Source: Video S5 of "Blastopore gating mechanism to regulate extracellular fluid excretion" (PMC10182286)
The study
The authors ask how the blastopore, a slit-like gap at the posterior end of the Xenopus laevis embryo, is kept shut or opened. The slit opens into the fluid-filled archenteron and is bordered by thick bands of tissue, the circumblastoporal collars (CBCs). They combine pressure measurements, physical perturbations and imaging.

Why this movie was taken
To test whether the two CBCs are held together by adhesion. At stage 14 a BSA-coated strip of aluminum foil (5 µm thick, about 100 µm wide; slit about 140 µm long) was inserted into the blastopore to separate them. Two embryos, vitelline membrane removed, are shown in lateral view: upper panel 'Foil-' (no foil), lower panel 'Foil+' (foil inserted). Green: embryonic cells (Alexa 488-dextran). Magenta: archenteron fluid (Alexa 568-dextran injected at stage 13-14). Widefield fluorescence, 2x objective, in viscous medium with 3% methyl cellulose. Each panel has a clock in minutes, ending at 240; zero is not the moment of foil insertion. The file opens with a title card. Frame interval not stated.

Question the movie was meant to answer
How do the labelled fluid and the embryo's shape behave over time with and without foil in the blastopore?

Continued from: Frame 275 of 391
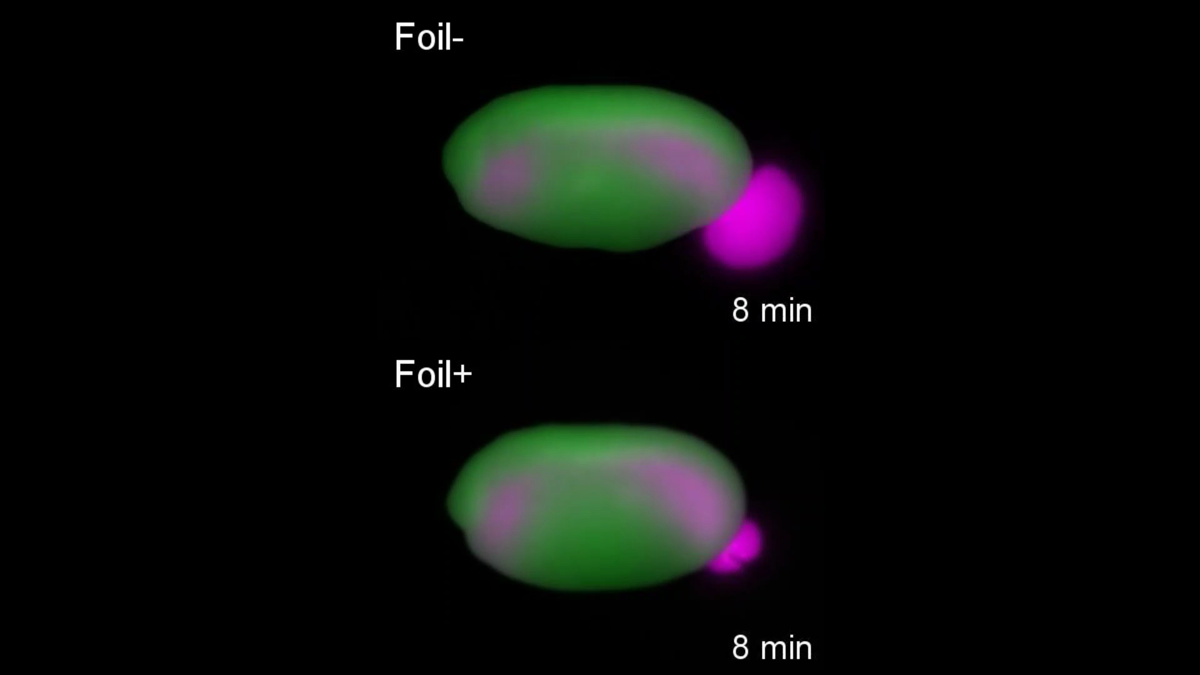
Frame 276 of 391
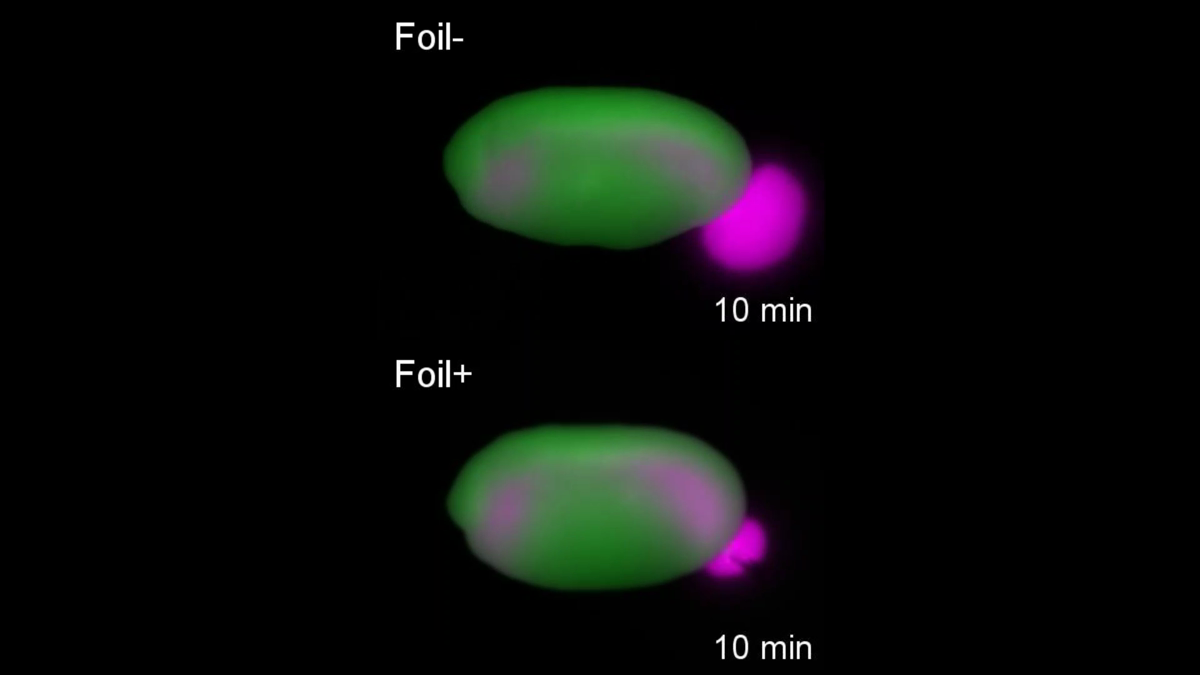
The control embryo's discharge begins to slow, with somewhat over a third of its tracer signal still inside. Both archenteron pockets keep dimming over these two minutes, but the loss is little more than half that of the previous two, and the droplet gains only about a fifth in volume after nearly doubling. This fits a cavity driven by its own stored pressure: as fluid leaves, the stretched wall relaxes and the driving force falls. Narrowing of the slit would also slow the flow, and the collars cannot be resolved well enough to tell. The body becomes about 3% shallower while its length barely changes, so the roof is probably settling toward the yolky floor as the remaining fluid layer thins. The anterior pocket fades along with the posterior one, further supporting a single connected cavity.

The foil-bearing embryo continues its slower release. Both lobes of its bead enlarge and the cleft between them sharpens, consistent with fluid emerging around the strip, while its archenteron keeps about four-fifths of its signal and its outline holds.

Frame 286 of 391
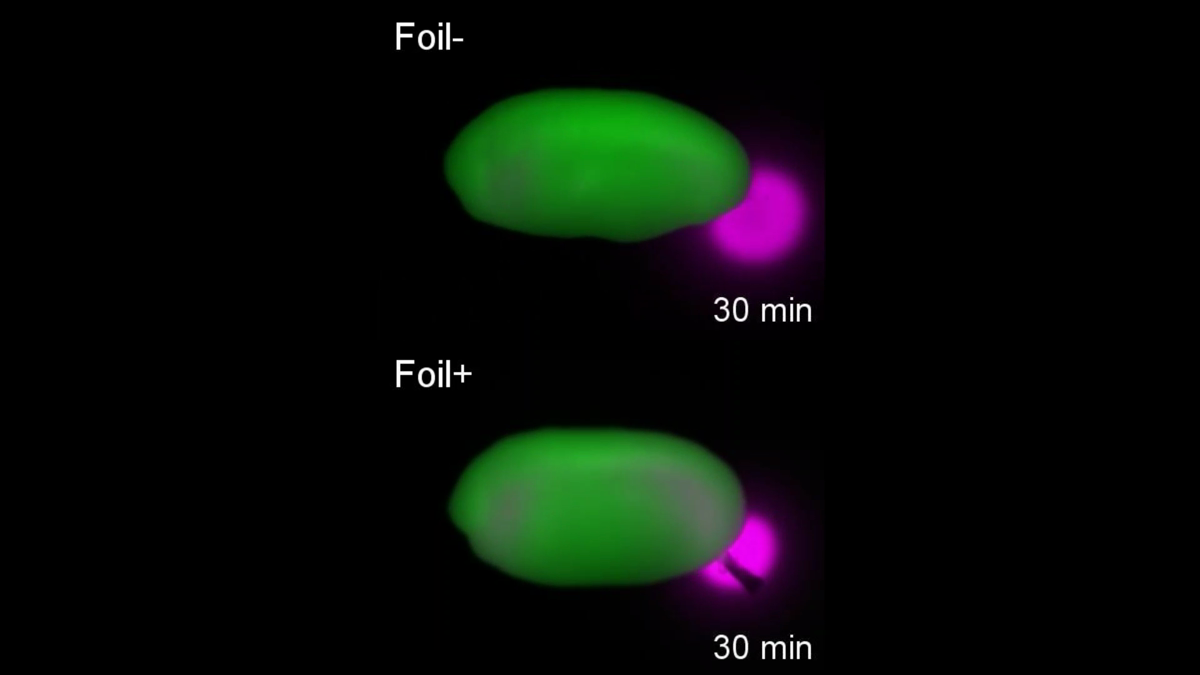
The foil-bearing embryo now drains much of its archenteron too, so its release is slower than the control's but not simply a small leak. Its anterior and posterior pockets dim together over these 20 minutes, from about four-fifths to two-fifths of the starting signal, while the bead around the strip enlarges, mostly in the first ten. The body becomes about 4% shallower with almost no change in length, the same response the control showed earlier: the wall probably settles inward as fluid leaves while the axis resists shortening. The foil now stands out as a dark bar between lobes of expelled fluid, which fits fluid passing around it.

The control's discharge tails off rather than stopping abruptly. Its droplet stops growing within the first few minutes, yet about a fifth of the tracer signal remains inside at 16 min and only traces by 30 min, as the body flattens a little further. The droplet then dims and gains a diffuse halo as dextran spreads into the medium. Outflow has become negligible by the end, either because little pressure remains or because the slit has closed. In the study's close-up of another embryo without foil, the slit still gapes more than 100 minutes after release begins, so lost pressure is the likelier reason.

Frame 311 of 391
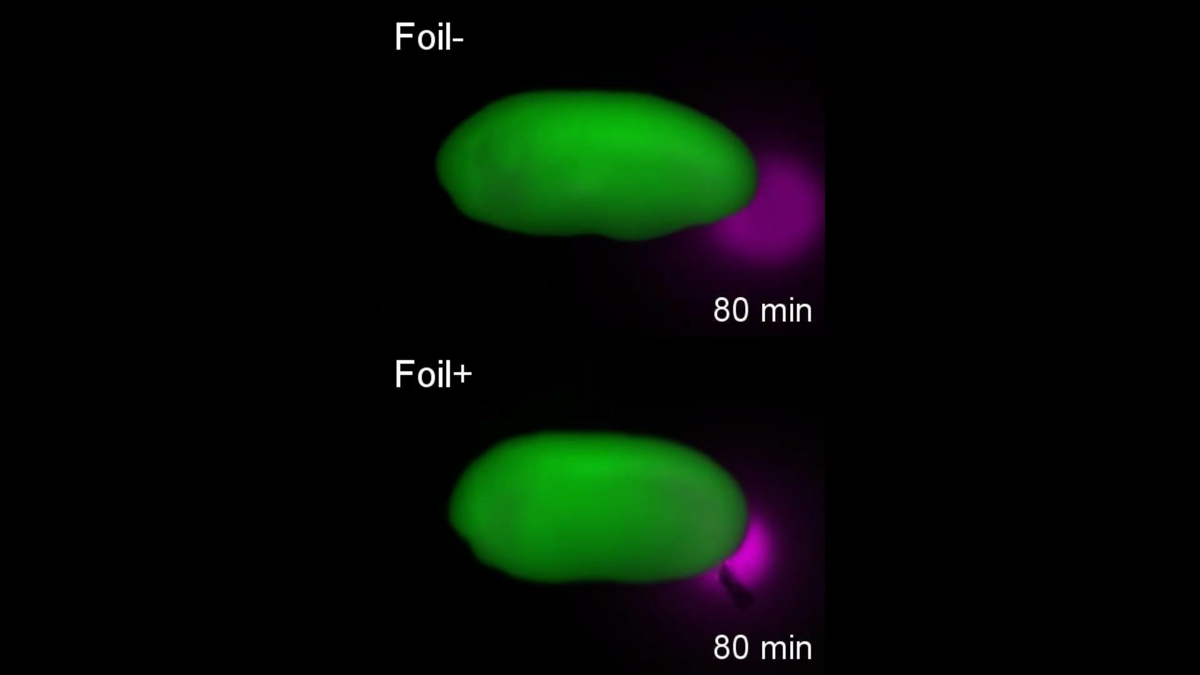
The foil-bearing embryo finishes most of its slow discharge, while the control, already drained, lengthens again. With the foil, both archenteron pockets fade, fastest over roughly the first 25 minutes, leaving only a weak posterior trace, and the body becomes about 6% shallower at nearly constant length. The bead around the strip stays bright at first, then dims and shrinks, so outflow has probably fallen below the rate at which dextran disperses.

The control gains about 5% in length with little further loss of height, although its gut holds almost no labelled fluid. Convergent extension therefore probably continues without a full archenteron. The foil-bearing embryo's lag could reflect its ongoing deflation or simply individual variation; another embryo from the study, without foil, also stopped lengthening while it drained, which favours deflation. The control's droplet keeps fading and broadening, with no sign of a second release.

Newly secreted fluid would be unlabelled, so renewed body swelling would be the clue to resealing, and neither embryo shows it yet.

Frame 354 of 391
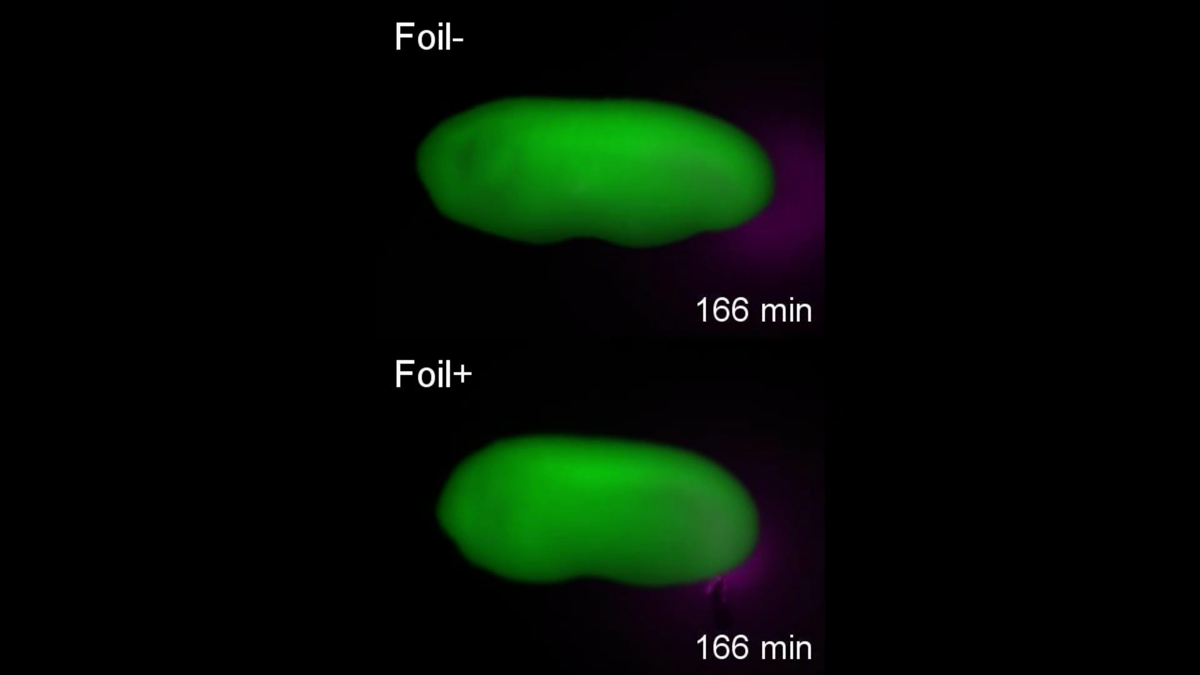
Both embryos elongate after emptying, the control continuing and the foil-bearing embryo resuming, so the axis probably keeps extending by convergent extension without the gut needing to be full. Over 86 minutes the control gains about 11% in length and the foil-bearing embryo about 8%, both at a fairly steady pace. The foil-bearing embryo's earlier lag therefore looks more like a pause during deflation than lasting damage. The belly also indents in mid-trunk in both, earlier in the control but to a similar depth by the end, as head and posterior regions grow out from the yolky mass.

The head and posterior regions keep their height while the mid-trunk becomes about 4% shallower in the control and 7% with foil. That is reshaping along the axis, with no sign of the body reinflating. A weak patch of tracer signal stays in the posterior trunk of each, nearly constant in strength while the expelled halo around it fades, so it is probably residual tracer in a posterior cavity rather than newly collected fluid.

The strip stays in place and swings ventrally with the slit, with a little tracer still marking its base. No fresh plume appears, and the expelled dextran outside only fades and spreads. This fits resealed collars, even around the foil, but an empty, unpressurised gut would leak little as well.

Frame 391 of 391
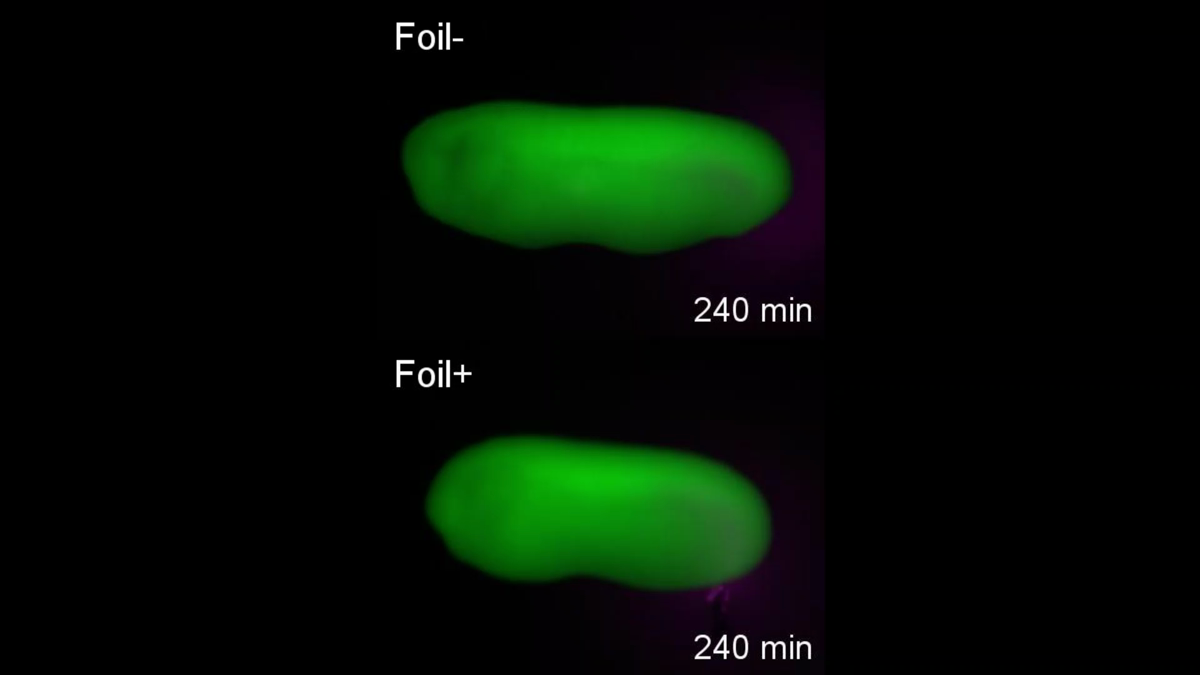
Both embryos keep extending their axis at about the same pace as before, the control by roughly 9% and the foil-bearing embryo by 7% in 74 minutes, with height barely changing. Elongation therefore continues for hours after the archenteron has emptied. The control's back dips slightly at mid-trunk as the head and tail regions grow out, while the belly indentation persists in both.

The control's posterior trunk patch becomes more sharply defined, mainly because the cell label over it dims while its tracer signal hardly rises. It probably marks residual tracer in a hindgut cavity seen through thinner tissue, not returning fluid. No second release appears, and the expelled dextran keeps fading outside. Resealing remains likely but unproven, because new fluid would be unlabelled and neither body clearly reinflates.

Overall, the foil-bearing embryo held nearly all its fluid for about four hours, with a slight seep along the strip in roughly the last 40 minutes, then discharged it more slowly than the control. Extensive adhesion between the collars thus seems unnecessary for closure, and compression by surrounding tissue is a plausible alternative, although this movie measures no force and shows one embryo per condition.

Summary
The *Xenopus* neurula keeps fluid in its archenteron behind a blastopore that the collars hold shut, then releases it through that slit. From −240 min to about 0 min both embryos retained labelled fluid without an obvious plume while lengthening, the control by about a third and the foil-bearing embryo by a quarter, probably through convergent extension. In roughly the last 40 minutes a faint, growing point of tracer beside the foil suggested a slight seep. The fluid signal shifted toward the posterior end, near the collars, most clearly with foil.

Both released fluid around 0 min. The control's droplet appeared between 0 and 2 min; about half its internal tracer signal was gone by 8 min, four-fifths by 16 min and nearly all by 30 min. The foil-bearing embryo drained more slowly, losing half by about 23 min and nearly all by 60 to 80 min. In each, the body became shallower while its length barely changed, so the wall probably sank inward as the cavity emptied.

Elongation then continued to 240 min. From 30 min, the control gained about 27% in length and the foil-bearing embryo about 16%, after a pause while it drained. No second plume appeared. Resealing is therefore likely but unproven, because newly secreted fluid would be unlabelled and an unpressurised gut would leak little. In the study's close-up of another embryo without foil, the slit gapes for more than 100 minutes after release begins and has narrowed to a thin line by about 145 to 165 min, so the end of outflow need not mark reclosure.

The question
This movie partly answers it. With or without foil, the embryos retain fluid and elongate for about four hours (frames 91, 199 and 247), release it posteriorly (273 to 276), become shallower (286 and 311), and elongate again (354 and 391). Retention of nearly all the fluid around the foil argues that adhesion along most of the slit is unnecessary, and fits collars squeezed together by surrounding tissue. It does not measure that force or exclude adhesion along the uncovered edge. The late seep shows that the seal around the strip is not perfect. There is one embryo per condition, and the clocks may be aligned to each release, so they cannot show whether foil changes release timing.

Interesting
1. The control elongates after emptying at least as fast as before. Axis extension may not need a full archenteron. Confidence is high for the observation, since another foil-free embryo in the study does the same, and moderate for the interpretation, since unlabelled fluid could refill the gut. Test: drain embryos repeatedly, measuring pressure and length.

2. The foil-bearing embryo takes about 23 minutes to lose half its tracer signal, the control about 8. The foil may obstruct flow or limit slit opening, but another foil-free embryo in the study takes about 18 minutes, so ordinary variation or different imaging conditions could account for much of the gap. Confidence is high for the difference in these two embryos, low for any effect of foil. Test: record pressure and slit width in many embryos, with varied foil widths and sham insertions.

3. Posterior fluid signal strengthens before release in both embryos, while the anterior signal falls in the last hour. A foil-free embryo elsewhere in the study shows the same shift. Fluid may be displaced toward the collars as head and trunk tissues thicken, helping to load the outlet. Since the study measured steady pressure of about 10 Pa before and during release, weakening of the collars may matter more. Confidence is moderate for redistribution, low for a causal role, since thinner overlying tissue could also brighten it. Test: optical sectioning to measure local cavity volume, with pressure recording and blocked axial extension.

4. Tracer appears beside the foil about 40 minutes before the main release. The collars' grip on the strip may already be loosening, with the foil offering a path that reveals it early. Confidence is moderate that it is tracer, because the earlier stub was neutral scattered light, and low for the cause. Test: image the slit at higher magnification with foil, and with fluid labelled in many embryos.

